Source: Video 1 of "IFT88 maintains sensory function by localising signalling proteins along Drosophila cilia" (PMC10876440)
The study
The authors ask whether the intraflagellar transport protein IFT88 (DmIFT88, also called nompB) has a role in fly sensory cilia after they have been built, using chordotonal neurons, which are ciliated mechanosensory neurons.

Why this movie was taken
To look at DmIFT88 in living, fully assembled cilia. It shows lch5, a group of five chordotonal neurons, in a wandering third-instar larva held in PBS between slide and coverslip at 25°C. eGFP::DmIFT88 (isoform RD) is overexpressed in these neurons with Gal4-Iav. Single panel, spinning-disc microscope; the field covers dendrite tips and cilia. Each cilium has a proximal and a distal zone separated by the ciliary dilation. The only marker is eGFP; the colours appear to be an intensity scale (black/blue low, yellow/white high), but no key is given. Methods: one image every 120 ms (100 ms exposure), 2 min at most. No clock, scale bar or labels; playback speed is not stated, and about half the file's frames are repeats.

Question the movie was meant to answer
How does DmIFT88 behave in fully formed cilia: does it move, and if so where, in which direction and how fast?

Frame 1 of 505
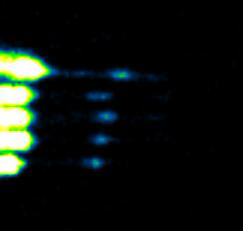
Five chordotonal neurons of lch5 lie side by side, each ending its dendrite in a single cilium that senses stretch and vibration. From other work, the proximal zone carries the TRPV channels Iav and Nanchung and axonemal dynein arms, the distal zone carries NompC, and the ciliary dilation separates them. Cilia make no protein of their own, so IFT trains supply them: kinesin-2 motors haul trains tipward and dynein-2 brings them back, with IFT88 as a core subunit of the IFT-B complex. These cilia are already built, so the experiment asks whether DmIFT88 still travels in them, perhaps to maintain their membrane proteins.

At this moment the neurons hold a large pool of eGFP::DmIFT88 in their dendrite tips, where signal saturates; overexpression probably swells this pool, and clipping hides any structure such as the basal bodies. Much less protein is inside the cilia. Each has one compact accumulation partway along, most likely at the dilation, though no second marker confirms this. One outermost cilium also carries a faint streak through its proximal zone, and weak signal lies beyond the accumulation in several cilia, suggesting some DmIFT88 reaches the distal zone. These faint patches could be trains or diffuse protein; one frame cannot show movement.

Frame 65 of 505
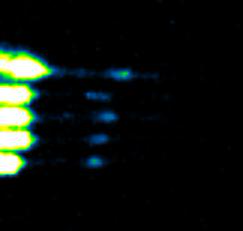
DmIFT88 travels tipward in these finished cilia as discrete packets, while a larger pool stays at the presumed dilation. In the brightest outermost cilium, the streak seen at the start was already a packet: it advances steadily and merges with the accumulation by about frame 50. A second packet leaves the dendrite tip near frame 30 and is now almost halfway out. Two loads spaced along one cilium, each moving one way at nearly constant speed, fit IFT trains hauled by kinesin-2, although no motor is labelled; diffusion would spread the signal both ways.

The middle cilium is loading too. Its patch left the dendrite tip around frame 28 and now lies about 40% of the way to the accumulation. A much fainter packet is starting in the cilium on the other side of it. Trains are therefore sent out by at least three of the five neurons.

The accumulations keep their positions. Their image-to-image flicker has no persistence, so it does not show protein rearranging. Weak DmIFT88 signal beyond them in several cilia is steady when images are averaged, so some protein resides in the distal zone, but nothing is seen crossing.

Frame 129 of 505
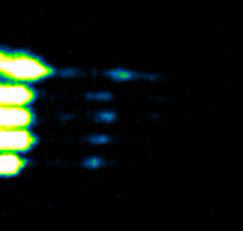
The second DmIFT88 packet completes the outermost cilium's proximal zone, so the neuron delivers trains all the way from its dendrite tip to the presumed dilation. The packet keeps one speed and reaches the accumulation around frames 105–115, after about 90 frames of travel, or some 11 seconds if each image is 120 ms. A broader, weaker packet leaves the base near frame 100 and is now about a third of the way out.

Other neurons do the same. In the middle cilium the first packet reaches the accumulation at about the same time, and a second, which left near frame 70, is now about halfway. The faint packet in the cilium beyond it also fades into its accumulation. Tipward IFT, probably by kinesin-2, is thus shared by several neurons. In the outermost cilium's neighbour a very faint, fast streak runs from the accumulation toward the base around frames 78–90; it could be a return by dynein-2 but barely exceeds noise.

The accumulations and the weak distal signal stay in place. Distal patches that seem to come and go change no more coherently than noise from one image to the next, so they indicate a sparse resident pool rather than individual arrivals.

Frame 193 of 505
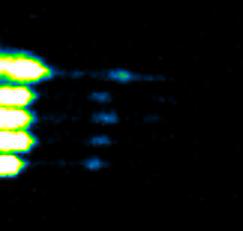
The outermost neuron sends another packet of DmIFT88 into its cilium while the previous one is still on its way. The earlier packet broadens and dims but keeps moving outward, nearing the accumulation by about frame 185. The new one separates from the dendrite tip near frame 160 and is now about 40% of the way out. Successive trains therefore share one cilium, each moving tipward, probably under kinesin-2. Dimming on the way could mean that a train spreads out, loses protein or bleaches.

The middle cilium's second packet passes the halfway point and fades as it nears its accumulation, and a third is now gathering beside that dendrite tip. The outermost cilium's neighbour shows a faint tipward shift that cannot be followed beyond about mid-zone. No inward run stands out.

All five accumulations stay in place. The loss of the bright centre in the opposite outermost one is image-to-image flicker, so it does not show net release. Weak DmIFT88 persists in the distal zones of the outermost, neighbouring and middle cilia, but no packet is seen crossing into them.

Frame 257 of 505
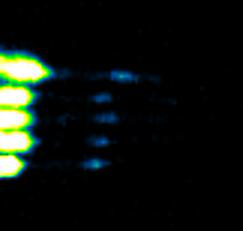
Three neurons now have DmIFT88 trains under way. In the outermost cilium the last packet stays intact, though faint, and reaches the accumulation by about frame 245. Another, fainter still, leaves the dendrite tip near frame 210 and is now about 60% of the way out. The middle cilium's patch can be traced back to its dendrite tip near frame 180; it has moved only about 45% of the way, roughly half the pace seen in the outermost cilium. The outermost cilium's neighbour carries a diffuse packet that has covered most of its proximal zone. All three move tipward, as expected of kinesin-2 transport. The slower pace could reflect fewer engaged motors or pauses, which this marker cannot show.

The weak distal pools persist, and their apparent fading and return is not distinguishable from noise. The bright centre of the opposite outermost accumulation switches on and off in the same uncorrelated way, so this is no evidence for exchange. No train is seen entering a distal zone or returning.

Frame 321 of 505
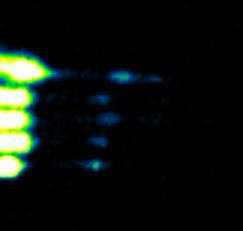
The outermost cilium's neighbour launches the brightest DmIFT88 packet it has carried so far. A compact spot separates from its dendrite tip around frame 290 and advances steadily tipward, now nearly a quarter of the way to the accumulation. Loading of bright trains is therefore not peculiar to the outermost neuron.

Earlier trains finish or fade. The outermost cilium's faint packet nears its accumulation by about frame 275, and the neighbour's diffuse one arrives around frame 265. The middle cilium's slow packet passes the halfway point near frame 280, then becomes too scattered to follow. The outermost neuron pauses: weak signal stays just beyond its dendrite tip without advancing, and fresh material begins to gather there near frame 320, perhaps the next train assembling.

Beyond the accumulations, DmIFT88 stays as a weak pool that is brightest well out in the distal zone, with a dimmer gap before it in the outermost, neighbouring and middle cilia. Tails, gaps and spots in single images change without persistence, so they do not trace entry or exit. Trains might pause or turn round at that distal site, but neither the tip nor a reversal can be identified. The accumulations hold position.

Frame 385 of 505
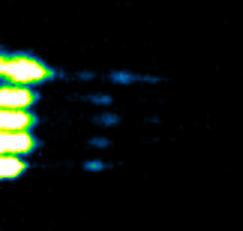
Two neighbouring neurons now move bright DmIFT88 trains at the same time. In the outermost one, material collects against the dendrite tip until about frame 345, then departs as a packet that is now just over halfway to the accumulation. In its neighbour, the compact spot that set out earlier continues without visible reversal and is now about 70% of the way. Each advances in one direction at a nearly constant pace, the neighbour's somewhat slower, which diffusion would not produce; this is what trains pulled by kinesin-2 should do, although the motor is not visible. The stationary phase before departure in the outermost cilium was probably a train assembling or waiting at the base.

The middle cilium carries only diffuse proximal signal. No packet crosses a presumed dilation, and no return run stands out. The weak distal pools remain where they were, and the shapes they take from image to image do not persist. The accumulations stay put, so a lasting store continues as packets enter the proximal zones.

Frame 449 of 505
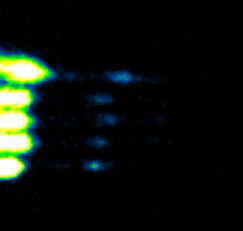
DmIFT88 now also travels back toward the base. In the cilium between the middle one and the opposite outermost one, a small packet emerges from the base-facing side of the accumulation near frame 399 and reaches the dendrite tip by about frame 420. It crosses the proximal zone several times faster than the tipward packets, in about 2.5 seconds if each image is 120 ms. Its direction and speed fit retrograde IFT by dynein-2; in trypanosomes too, return trains are faster than outgoing ones (PMC4003483). The packet may have come from the store at the presumed dilation or passed through it unseen from the distal zone.

Two tipward trains complete their journeys. The neighbour's compact spot reaches its accumulation around frame 415, and the outermost cilium's packet joins its own around frame 435. That accumulation gains no lasting brightness, so an arriving packet may mix into the pool while other material leaves, or be too small to register. The outermost dendrite tip bulges again, and a fainter packet is already about 30% of the way out. The neighbour is loading another weak one.

Distal signal stays weak, and no packet emerges beyond an accumulation.

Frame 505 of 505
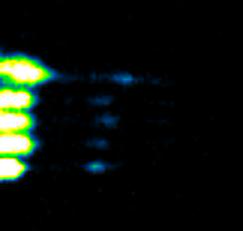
The fainter DmIFT88 packet behind the last train keeps travelling tipward, so the outermost neuron sends trains in succession. It spreads into weak spots whose leading signal is now roughly 70% of the way to the accumulation, at about the pace of the train before it. In the neighbouring cilium another diffuse packet has moved about two-thirds of the way out. Both agree with kinesin-2 transport. No further return run like the recent fast one can be followed.

Beyond the accumulations, the weak distal pools remain. Spots that seem to shift baseward in the middle cilium do not persist from image to image, so they are not evidence of return there.

Overall, DmIFT88 moves both ways through the proximal zones of these finished cilia: many slow tipward packets in several neurons and one clear, faster baseward packet. Some protein resides in the distal zone, but transport across the presumed dilation is unseen. Four accumulations have dimmed gradually since the start while the opposite outermost one has not. The dendrite tips follow the same pattern, which points to bleaching combined with a focus shift rather than loss from the dilation. Any role in maintaining membrane proteins needs other experiments.

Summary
The five lch5 neurons keep a large pool of eGFP::DmIFT88 in their dendrite tips and a smaller, lasting accumulation partway along each finished cilium, probably at the ciliary dilation. Packets travel between them through the proximal zone, as expected of IFT trains, although no motor is labelled. The outermost cilium carries about seven tipward packets. The first is already under way at frame 1 and joins the accumulation by about frame 50; others leave the dendrite tip near frames 30, 100, 160, 210, 345 and 430. Most reach the accumulation or close to it. The middle cilium sends packets from about frames 28, 70 and 180. The outermost cilium's neighbour sends faint ones and then a bright one, from about frame 290 to 415. One clear packet runs the other way: in the cilium between the middle and the opposite outermost one, it goes from the accumulation to the dendrite tip at about frames 399–420. Weak signal persists beyond the accumulations in several cilia. The 505 frames are all distinct, so at one image per 120 ms the movie covers about 61 seconds, though the file does not confirm the timing.

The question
DmIFT88 clearly moves in fully formed cilia, in both directions, through the proximal zone. Tipward travel is common and seen in at least four of the five cilia, one of them with only faint packets. Baseward travel rests on one well-resolved packet; a few fainter streaks in the two brightest-loading cilia are near noise. Tipward packets take about 90 to 140 frames to cross the visible proximal zone, or some 11 to 16 seconds at 120 ms. The baseward packet covers about three-quarters of its zone in 20 frames, about 2.4 seconds, making it roughly 2.5 to 6 times faster. Without a scale bar, speed in micrometres is not measurable; if the proximal zone is about 5 µm, as in adult antennae (PMC9349282), tipward speed would be roughly 0.3–0.5 µm/s and return about 1.6 µm/s. That is a guess, since lch5 cilia may differ. Some DmIFT88 resides in the distal zone, but no packet is seen crossing the accumulation.

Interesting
First, the return packet is fast and small, so slower sampling would miss it, and many returns may go undetected while tipward trains stand out. Dynein-2 is the likely motor: without its heavy chain, Btv, DmIFT88 spreads abnormally in antennal cilia (PMC10556659). Confidence is high for this one event and low for how often it occurs. Imaging in a *btv* mutant would test the motor.

Second, averaged distal signal is brightest well beyond the accumulation, after a dimmer gap, in the outermost, neighbouring and middle cilia. Its image-to-image changes are no more coherent than noise, so it looks like a lasting pool near the distal end. Trains may pause or turn round there. Confidence is good for the pool, low for the cause. A tip marker and a brighter tag would help.

Third, four accumulations dim gradually, and so do their dendrite tips, while both hold or brighten in the opposite outermost neuron. Bleaching plus a tilt in focus explains this better than loss from the dilation. Confidence is moderate. Bleaching single accumulations and timing recovery, with a dilation marker, would test exchange.

